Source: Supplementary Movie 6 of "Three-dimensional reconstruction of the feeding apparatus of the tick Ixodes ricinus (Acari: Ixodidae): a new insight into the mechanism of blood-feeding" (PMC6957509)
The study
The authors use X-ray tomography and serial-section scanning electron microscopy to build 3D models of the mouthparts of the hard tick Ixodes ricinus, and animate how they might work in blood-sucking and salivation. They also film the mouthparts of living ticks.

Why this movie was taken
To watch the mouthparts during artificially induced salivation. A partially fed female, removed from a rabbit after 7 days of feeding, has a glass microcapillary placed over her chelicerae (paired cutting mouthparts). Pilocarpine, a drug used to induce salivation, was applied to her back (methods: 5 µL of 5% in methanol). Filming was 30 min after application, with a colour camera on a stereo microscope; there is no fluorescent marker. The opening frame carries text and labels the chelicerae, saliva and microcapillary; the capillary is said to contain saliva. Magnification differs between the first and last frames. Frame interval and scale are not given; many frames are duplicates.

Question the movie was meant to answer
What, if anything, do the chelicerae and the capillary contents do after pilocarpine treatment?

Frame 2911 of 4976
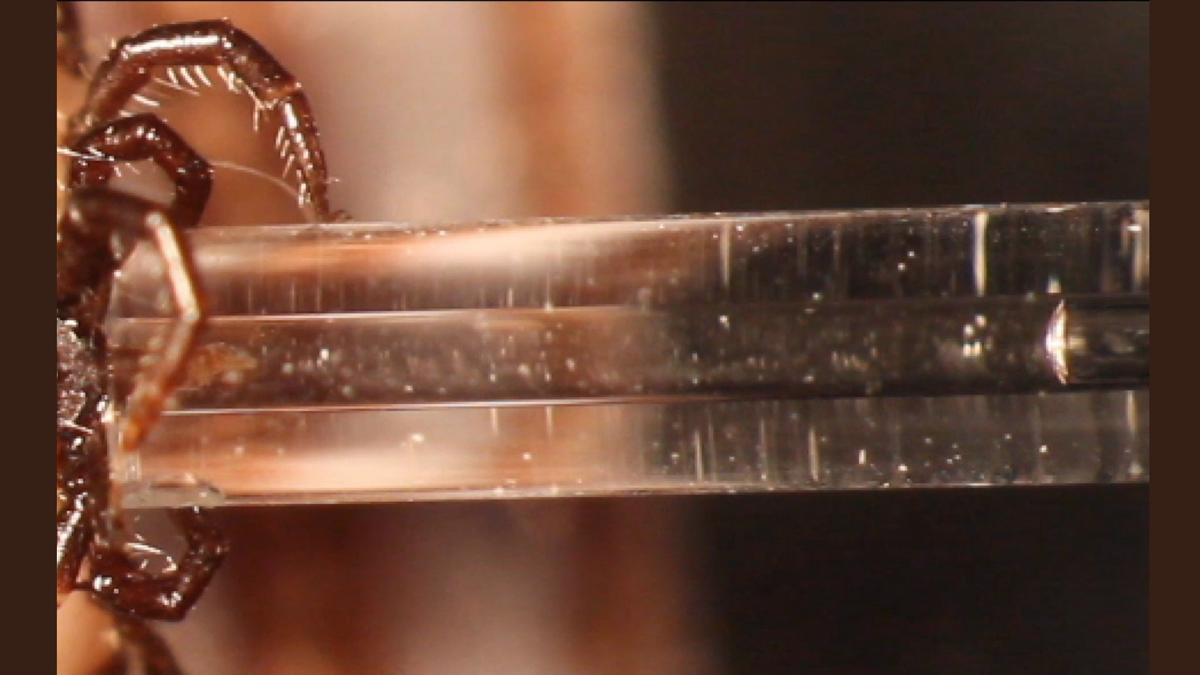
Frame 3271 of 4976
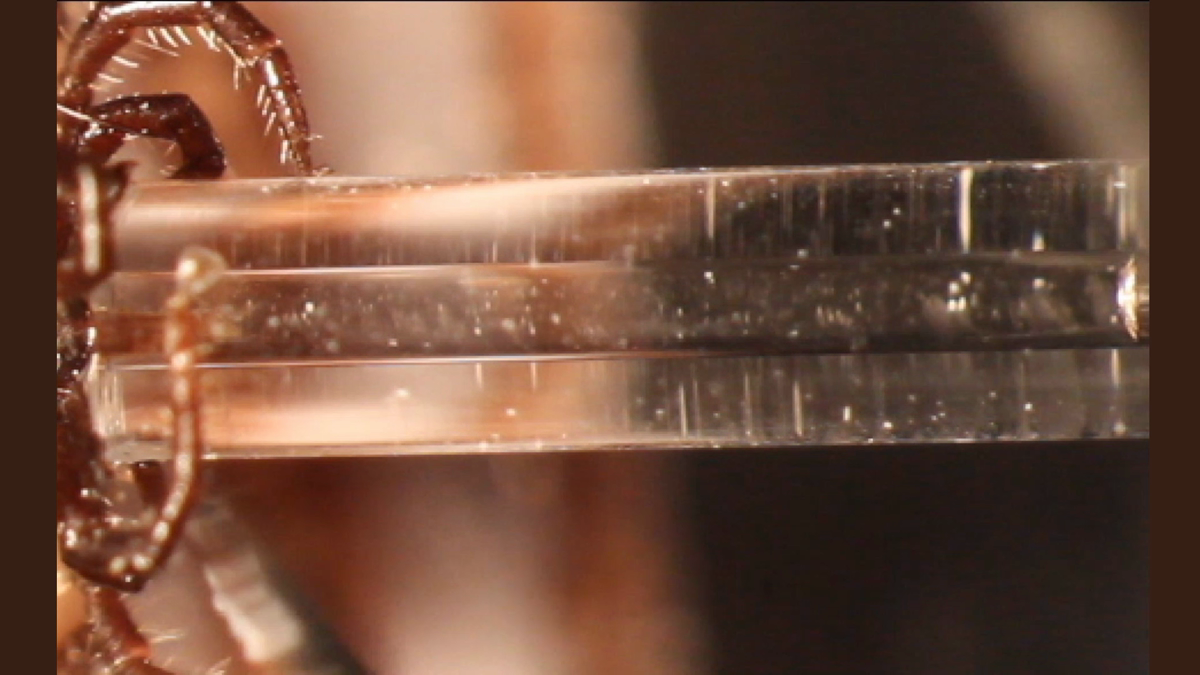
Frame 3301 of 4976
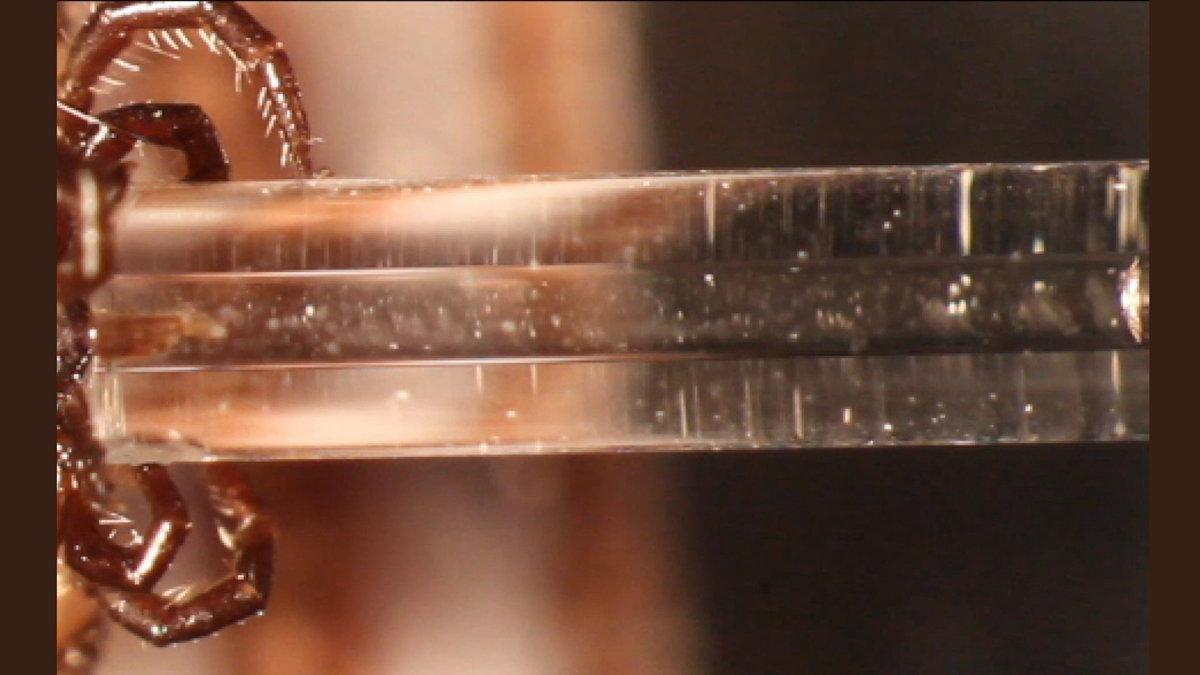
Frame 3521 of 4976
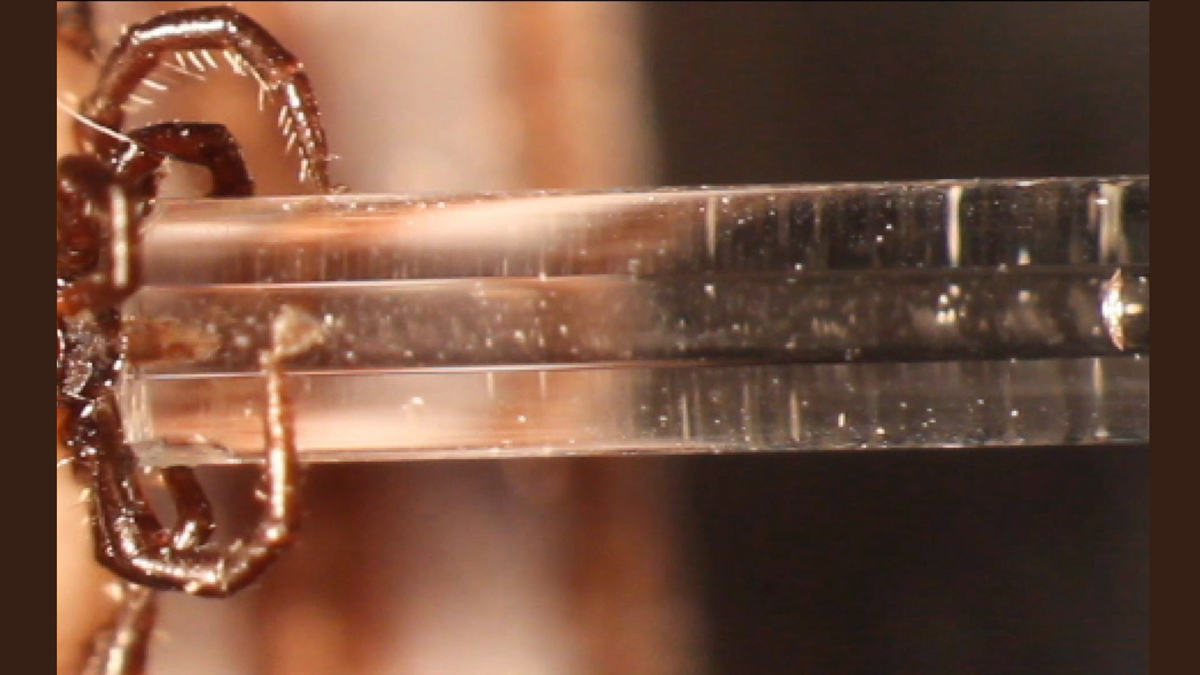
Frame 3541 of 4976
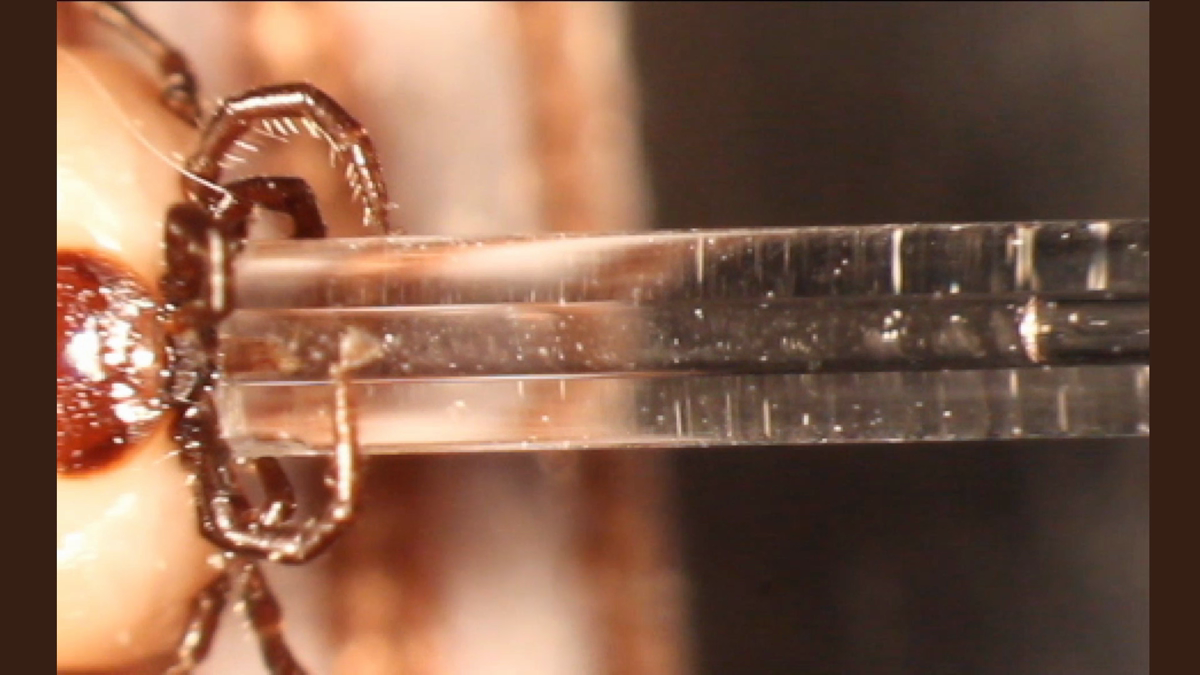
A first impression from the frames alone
The tick appears to take fluid back through the mouthparts in the middle of induced salivation. Seen: after some 3300 frames without a clear fall-back, the front retreats by about 0.4 bore width against fixed glass marks. Its meniscus becomes deeply rounded (frame 3409), as a receding contact line would. A glint at the tube mouth moves inward over the same frames, then both ends return. Two ends approaching each other means the column loses volume and is not simply sliding along the tube. Established: feeding ticks suck with a muscular pharynx as well as salivate. Inference: the pharynx can run during drug-induced salivation, so the front reports secretion minus uptake, and some earlier stalls could be hidden drinking. The background mentions no uptake. A tool had moved the legs shortly before, and wicking onto the body is not excluded.

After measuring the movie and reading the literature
Drugged tick's saliva column twice shrinks, then rebounds
While one tick was made to drool into a glass tube, the liquid twice drew in from both ends and then sprang part of the way back; the tick may have briefly taken its saliva back up, but the film cannot show where the fluid went.

Where the fluid goes is not tested by this film: no dye, no view of the underside, no muscle recording. What can be tested is whether the saliva column really shrinks.

It does, in 2 of 2 retreats, in one tick. As pilocarpine makes a fed Ixodes ricinus female salivate into a capillary, the front of the column mostly advances. Against registered glass it falls 0.45 bore widths at 3304-3412 and 0.185 bore at 4582-4636. The first reader missed the second. Each time the rear surface at the tube mouth also moves inward and later returns. Brightness just inside the mouth separates event frames from all other frames in the same stretch (9 against 14 frames, and 6 against the rest), and rear position follows front drawdown (rho 0.90 and 0.71). The windows were chosen after seeing the data. Two ends approaching each other mean lost volume, not sliding. No tool is in view in the second event.

Both retreats end suddenly: 50% and 60% of the lost front position returns in one decoded step. These rank 1st and 4th of 435 steps; ordinary advance contains two steps faster than the second rebound, so only the first is exceptional. Part may be relaxation of meniscus shape.

Drinking followed by partial release fits the tick's known alternation of sucking and salivation, but this is inference. Fluid swallowed to the gut should not return so fast. Hidden wicking under palps or legs is nearly as likely. No growing wet patch is seen, but the underside is out of view and a hind leg is folded forward near both minima; in the second event it arrives after retreat began and leaves after the rebound began. Changes in chelicera extension do not track front speed, although extension level correlates weakly. The first reader's idea that earlier stalls hide drinking is not supported at 1945-2010, where no inward rear glint appears; at 500-640 it is untested.

The source paper uses this movie for chelicera motion only; its two figures show anatomy and its supplement holds legends. Movie 5 shows no meniscus. The nearest opened paper, PMC5669254, shows unfed Ixodes scapularis drinking from a capillary without salivation. I found no report of column shrinkage during induced salivation, though only open papers were searched.

Verdict: shrinkage confirmed, 2 events in 1 tick; drinking about even odds and not shown.

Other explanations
1. Wicking or a liquid bridge on the hidden side of palps, basis or legs, filling slowly and snapping back (about 40%). For: wet legs and fluid at the tube mouth, slow loss with quick return, tool work before event 1, leg folded forward near both minima. Against: no wet area seen to grow; in event 2 the leg arrives (4618) after retreat began (4591) and leaves (4654) after the rebound began (4645). Untested: underside. 
2. Backflow into salivary ducts or uptake by type I acini without pharyngeal drinking (about 8%). For: these acini absorb water in Ixodes; isolated acini pump. Against: absorption gives no quick return. Untested. 
3. Displacement by mouthparts (about 3%). Against: chelicerae cycle throughout without fall-backs; change in a chelicera proxy does not track front velocity (rho 0.05, p 0.60; 0.13, p 0.16). Contrary result: the proxy's level does correlate weakly (rho 0.27, p 0.007; 0.34, p 0.0003), and in event 1 the rebound occurs with a chelicera extended. 
4. Sliding, drift, evaporation (about 1%). Excluded by opposite motion of the ends, glass registration, and the reversal.

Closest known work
Nearest opened: PMC5669254: dehydrated unfed I. scapularis females ingest dye from a capillary placed on the mouthparts into midgut and type I acini, measured from reduced fluid length. Same: fluid taken from a capillary. Different: unfed, no pilocarpine, no salivation at the time. 
PMC7138852 (opened): A. americanum drinks water from a capillary; cites reports of no water drinking in I. ricinus. 
PMC13022164 (opened by keyword): I. ricinus salivating into capillaries after muscarinic drugs, cumulative volume over 60 min; no retreat in passages read. 
PMC6957509 (opened): the source; alternation of sucking and salivation as background. 
PMC4748274 and PMC6382211 (opened by keyword): salivary secretion; no fall-back in passages read. 
PMC7524744 not opened; older electrical recordings of feeding not accessible. 
Left as new: two reversible, two-ended shrinkages of the saliva column during pilocarpine salivation in one I. ricinus female; the cause is open.

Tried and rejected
Stage drift. Time cut at rebound: unlikely, not excluded. Tool as sole cause: event 2 has none in view. Stalls as hidden drinking: not supported at 1945-2010; untested at 500-640, where the mouth is out of view. Chelicera displacement (with a weak contrary correlation). Flow tracers: bore features are stationary. Movie 5: no meniscus. Physical volume: no scale. Withdrawn from the first draft: that both rebounds are several times faster than any ordinary advance; only event 1's exceeds every other step.

